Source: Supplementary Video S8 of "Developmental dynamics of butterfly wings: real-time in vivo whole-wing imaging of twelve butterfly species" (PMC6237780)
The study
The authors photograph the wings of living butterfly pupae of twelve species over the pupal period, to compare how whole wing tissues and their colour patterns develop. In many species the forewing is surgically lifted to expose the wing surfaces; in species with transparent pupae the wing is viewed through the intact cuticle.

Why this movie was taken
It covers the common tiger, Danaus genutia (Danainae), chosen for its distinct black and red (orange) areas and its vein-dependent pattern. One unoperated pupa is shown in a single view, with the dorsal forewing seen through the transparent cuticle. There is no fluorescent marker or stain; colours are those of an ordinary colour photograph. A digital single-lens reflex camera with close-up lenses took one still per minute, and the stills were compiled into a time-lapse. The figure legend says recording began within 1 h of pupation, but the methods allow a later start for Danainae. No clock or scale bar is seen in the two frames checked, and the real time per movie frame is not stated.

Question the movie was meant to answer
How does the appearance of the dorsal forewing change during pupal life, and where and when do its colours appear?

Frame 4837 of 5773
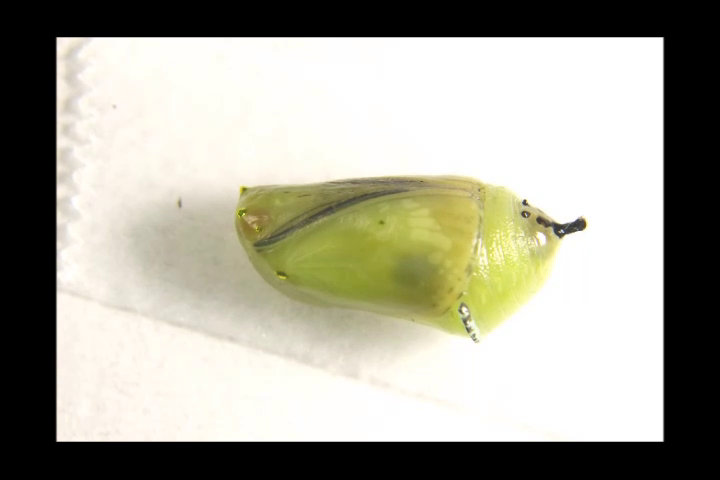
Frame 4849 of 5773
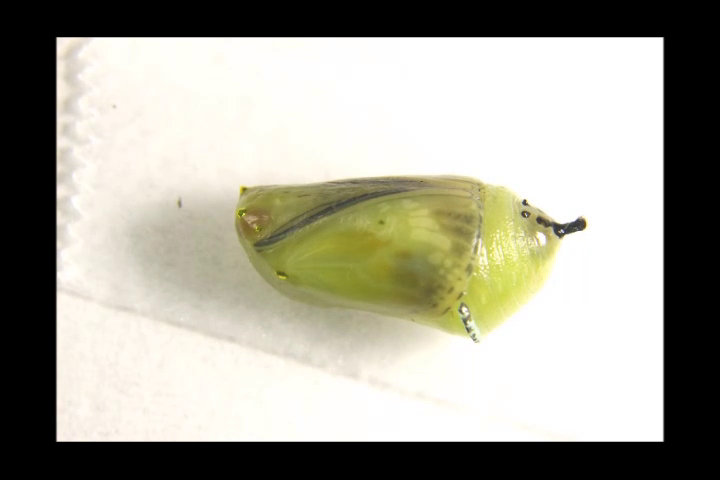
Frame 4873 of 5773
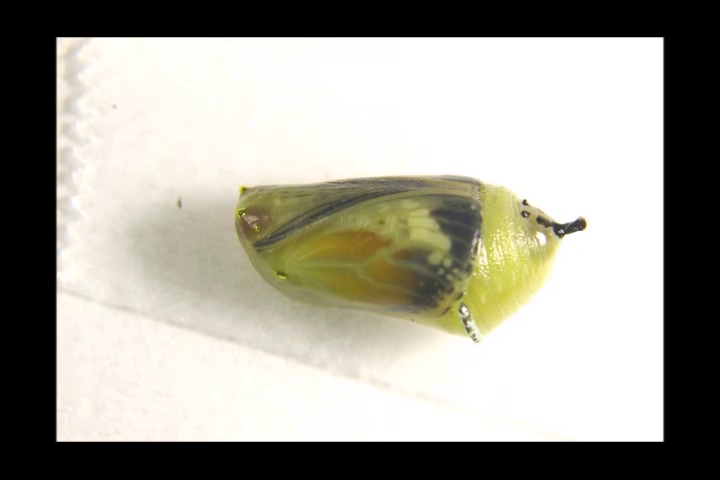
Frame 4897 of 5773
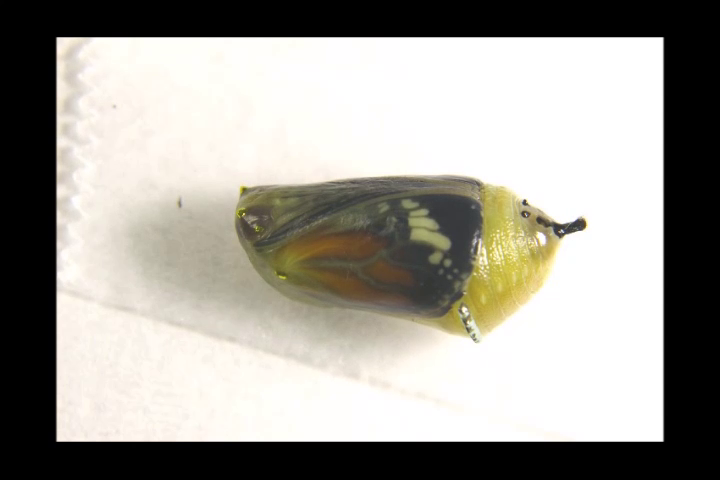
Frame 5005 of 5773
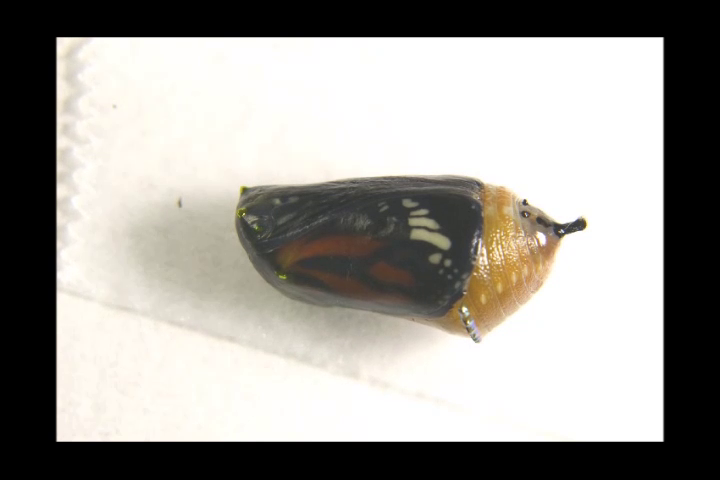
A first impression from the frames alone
Scales between veins blacken before scales on the veins, although both end black. Seen: at 4849 smoky bands near the tip are separated by pale lines. At 4873 the tip is nearly black, while pale vein lines still cross the orange. These lines grey by 4897 and are black by 4948-5005. Inference: vein scales run the same melanin programme on a later schedule. Alternatives are later scale maturation, slower precursor uptake, or a pale vein lumen that hides early pigment. If melanin precursors leaked from vein haemolymph, veins should colour first, and here they colour last. The species was chosen for its vein-dependent pattern, so a vein-linked delay is directly relevant.

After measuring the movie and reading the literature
Black wing veins colour after neighbouring black areas
Seen through the pupal case of one common tiger butterfly, lines over three wing veins turned black roughly 8-16 minutes after the wing beside them, although both end equally black; the source paper already says that the veins blacken late.

The test that would settle the cause, imaging single scales on and off veins in dissected wings, cannot be run on these movies. What follows is about when things look dark.

As the wing of one common tiger colours inside the pupa, black spreads between the veins first and the veins follow. The first reader saw this correctly: pale lines cross the smoky tip at frames 4851-4871 and the orange at 4871-4901, and are black by 4921-4951. The animal and background are steady.

The fair comparison is where vein and both flanks end equally black. On three traced veins the vein is half-dark later than both flanks in 43 of 43 such columns, in one animal; neighbouring columns are not independent. The delay is about 4 frames in the tip and 8 at the hind corner, or 8-16 min at the 2 min per frame implied by the figure. Since only one image per 20 min was decoded, these are interpolated. Vein and flank start equally bright, part by up to 1.38-fold, and end equal.

Some measurements go against the wider claim. Single random tip points scatter by about 6 frames; two of the hand-picked points had one flank slightly later than the vein, and three of five hind points had a flank ending reddish. Of seven points on lines crossing the white bars, five are later than all nearby black references and two are not.

In one D. chrysippus (S7), a vein crossing black is later than both flanks in 15 of 17 columns. Its veins in orange, which never blacken, are also pale. I did not see pale lines inside black in Idea or Ideopsis, so I claim nothing beyond these two Danaus animals.

Later darkening of scales over veins is favoured (about 60%), with a pale, fluid-filled vein as a serious rival (about 35%). Equal starting brightness and late lines between white bars argue against the rival; pale basal veins before any pigment and the orange veins of D. chrysippus argue for it. Veins being last does not fit leaked precursor as the cause of the order. A shared melanin programme is inference.

The source paper already reports the core: veins in D. genutia blacken relatively later, on both sides of the vein, then the black invades red; Idea is similar. Figure 6c shows it with an arrow; the timetable in figure 11 has no vein entry. Left as new are the comparison between areas that both end black and a delay estimate. The finding is real, mostly reported, and of modest added interest.

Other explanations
1. Optical delay by a pale, fluid-filled vein (about 35%). For: pale basal vein streaks precede any black (4781); veins in the orange of D. chrysippus, which never turn black, are also pale and still paler just before emergence; the vein centre is last; a vein that hides darkening lower layers could stay pale with equal dorsal pigment. Against: tip veins are no brighter than flanks before pigment, a constant tint would not shift a normalised time course, and 5 of 7 dark lines between white bars are also late although no pale line is seen there. Not excluded.
2. Later scale maturation: a form of the best explanation; cannot be separated here.
3. Slower precursor uptake: cannot tell.
4. Ordinary distal-to-proximal front: rejected as the whole cause; vein and flank share a column, and the vein is later than the flanks on both sides.
5. Drift, exposure or compression (under 5%): stable; blur would shrink the gap.

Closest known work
PMC6237780 (opened, passages) is nearest: same animal; reports late vein blackening in D. genutia and Idea. Left as new: a same-final-colour comparison and a delay estimate.
PMC3931798 (opened, passages): Junonia orithya; black begins in patches and spreads; no vein delay in the passages read.
PMC3443447 (opened, passages): Heliconius; scale maturation and sclerotization precede pigment; no vein-scale timing there.
PMC4815134 (opened, passages): ommochromes generally before melanin; not vein-specific.
PMC3610209 (abstract only): Spalt is not associated with vein melanization in pierids; pattern, not timing.
PMC10746645 (abstract only): Drosophila guttifera, vein-dependent transport of melanin precursors after eclosion; a different system.

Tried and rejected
Drift and exposure: too small. Random-position null: single points inconclusive, so whole veins were traced with a strict both-flanks-black rule. Half-time maps of S7, S6 and S11: coarse; S11 showed no late vein network inside black, which counts against a general Danaine rule. Orange veins: dropped as evidence for the same-end-colour claim. S7 points at the orange edge: several had one flank as late as or later than the vein; not used. White-bar lines as the latest class: narrowed to 5 of 7. Leakage as the driver of order: disfavoured, not excluded. Eight searches found no paper on vein-scale timing in Danaus; they cover only titles and abstracts of open papers.

